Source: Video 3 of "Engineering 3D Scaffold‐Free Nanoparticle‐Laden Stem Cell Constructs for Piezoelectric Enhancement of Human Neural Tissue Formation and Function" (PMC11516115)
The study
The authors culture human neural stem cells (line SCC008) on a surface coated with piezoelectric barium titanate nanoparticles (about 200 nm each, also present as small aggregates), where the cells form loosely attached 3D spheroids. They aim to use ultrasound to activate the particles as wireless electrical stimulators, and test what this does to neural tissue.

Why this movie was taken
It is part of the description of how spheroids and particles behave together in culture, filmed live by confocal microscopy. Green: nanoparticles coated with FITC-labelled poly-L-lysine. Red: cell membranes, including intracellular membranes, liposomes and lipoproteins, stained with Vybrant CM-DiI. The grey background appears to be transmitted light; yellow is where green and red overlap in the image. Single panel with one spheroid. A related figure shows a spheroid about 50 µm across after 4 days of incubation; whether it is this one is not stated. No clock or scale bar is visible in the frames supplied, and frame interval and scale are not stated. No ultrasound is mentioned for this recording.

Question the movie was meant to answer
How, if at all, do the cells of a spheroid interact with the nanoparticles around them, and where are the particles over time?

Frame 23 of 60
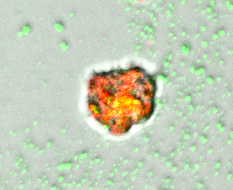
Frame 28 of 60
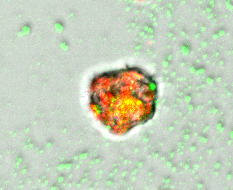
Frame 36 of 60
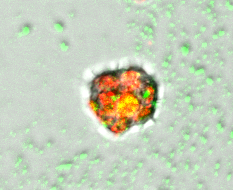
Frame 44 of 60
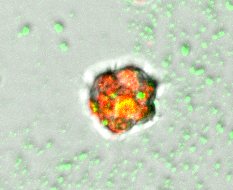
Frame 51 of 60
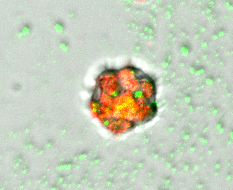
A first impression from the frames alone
Separate FITC cargoes converge from opposite sides. The frames show the captured aggregate moving inward from the particle-rich rim. Over the same period, the small foci on the other side of the midline shift slightly toward it and upward. By eye, their separation roughly halves between frames 28 and 60, and the aggregate covers most of that distance. Simple drift or rolling of the whole cluster should move cargo on one face in the same direction, so opposite motion argues against it. The inference is that intercellular flow, contraction around a common centre, or transport in several cells gathers particles toward the core. The notes follow only the aggregate. The foci's shift is small and could be a focus effect.

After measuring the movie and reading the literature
One particle clump moves inward; no two-sided gathering
A swallowed clump of particles travels towards the middle of a small ball of neural stem cells and so nears a second patch, but that patch slides sideways and gets no closer to the centre, so the movie does not show particles being gathered from both sides.

What cannot be tested comes first: these are single-plane movies without depth or nuclei, so neither the cause of particle motion nor rolling can be settled.

The claim was that a captured aggregate and small foci on the opposite side approach each other, and that particles are therefore gathered toward the core. As a distance, this is right. Between frames 28 and 60 the separation falls from 41 to 21 pixels, about 31 to 16 µm. Particles fixed to the dish move about one pixel, and tracking in either direction gives the same paths.

As gathering from two sides, it fails. Had the opposite focus stayed still, the separation would still have dropped to 24 pixels. From the centroid of the cell cluster, the aggregate falls from radius 30 to 14 pixels while the opposite focus goes from 9 to 11, sliding mainly up the image. Of five tracked foci, two move inward, two outward and one stays put. The second inward mover, a lower-left focus, shifts four pixels and speaks for gathering; so, weakly, do a confounded fall in interior particle radius and a one-pixel inward flow of membrane dye.

The argument against rolling does not hold either. In-plane rotation is rejected, but a three-dimensional roll can bring two points together in projection. It fits three foci within a pixel, and four within two pixels up to frame 44; over the longer interval a noisier fourth focus breaks the fit. By eye, kymographs show the aggregate sliding along a boundary between cell lobes and the opposite focus rising with a neighbouring boundary. I infer local cell rearrangement, perhaps with partial rolling, but estimates of membrane motion were inconsistent.

Video S2 is the same recording in a wider field, with two more spheroids. Large inward travel of one aggregate occurs in two of three spheroids. In the large one, separation from a central focus also halves, entirely through the aggregate, while the central focus moves outward; a far-left focus there does move inward. In the middle spheroid one pair separates and another barely closes. Overall, five of seven left-side foci move outward, some by only a pixel, and two inward.

The paper already reports uptake by sweeping and retracting filopodia, and Figure 2E follows what appears to be this aggregate inside. Inward carriage of surface beads into tumour spheroids is long known. What remains is ordinary: one aggregate taken up and moved inward.

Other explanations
1. Whole-cluster 3D rolling or tilting, about 20% alone. FOR: opposite motion in projection does not exclude it; a 3D rotation with free depths fits A and B exactly (83 degrees) and A, B, E within 1 px. With few points and free depths this is a weak test. AGAINST: adding the noisy D leaves about 8 px misfit for B, and all five foci leave up to 7.7 px; but A, B, D, E fit within 1.7 px over frames 28-44, which favours rolling early. The depth changes required are 13-20 µm while A stays visible; section thickness is not stated.
2. Core-directed gathering or contraction, about 10%. FOR: C moves in about 4 px; interior FITC-dominant radius excluding A falls 26.5 to 19.3 px; red flow has a mean inward component of 0.95 px, 76% of points inward; a far-left focus in the large spheroid moves in. AGAINST: B and D do not move in; mask area is steady (3483 px at frame 29, 3516 at 57); the radius measure depends on which foci brighten above threshold; the flow method missed most of A's motion.
3. Focus or brightness change creates B's shift, about 5%. FOR: B brightens three- to fourfold. AGAINST: continuous 7 px path, same in both tracking directions.

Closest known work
PMC11516115 (opened at passages): same data; reports uptake and inward displacement of the aggregate, not convergence. PMC7455028 (opened at passages): models and summarises Dorie et al. 1982/1986, in which inert microspheres added to tumour spheroid surfaces move radially inward with cells. Same: surface particles reach the interior. Differs: large tumour spheroids with birth at the rim and death in the core, many beads; here a 50 µm cluster with one aggregate. PMC6329783 (abstract only): tensional skin and compressive core measured with gel sensors; abstract opening describes no particle convergence. Left as new: only the small, mixed shifts of other foci, with no established cause.

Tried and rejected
Single 2D rigid rotation: rejected. Substrate drift: too small. Tracker artefact: rejected by four kernel widths, both directions. TV-L1 flow: recovered a synthetic shift (-0.81/+0.52 for -0.8/+0.5) but only -0.6 px in x at A, which moved -16 px; masked patch matching was window-dependent; neither is used as evidence of absence. FITC radial moment: points toward inward movement but is confounded by brightening foci. My first draft said left-side foci move outward in all three spheroids; recounting shows 5 of 7, so that claim is withdrawn. Not possible with these data: a focal-plane series, a nuclear label, or an independent recording.

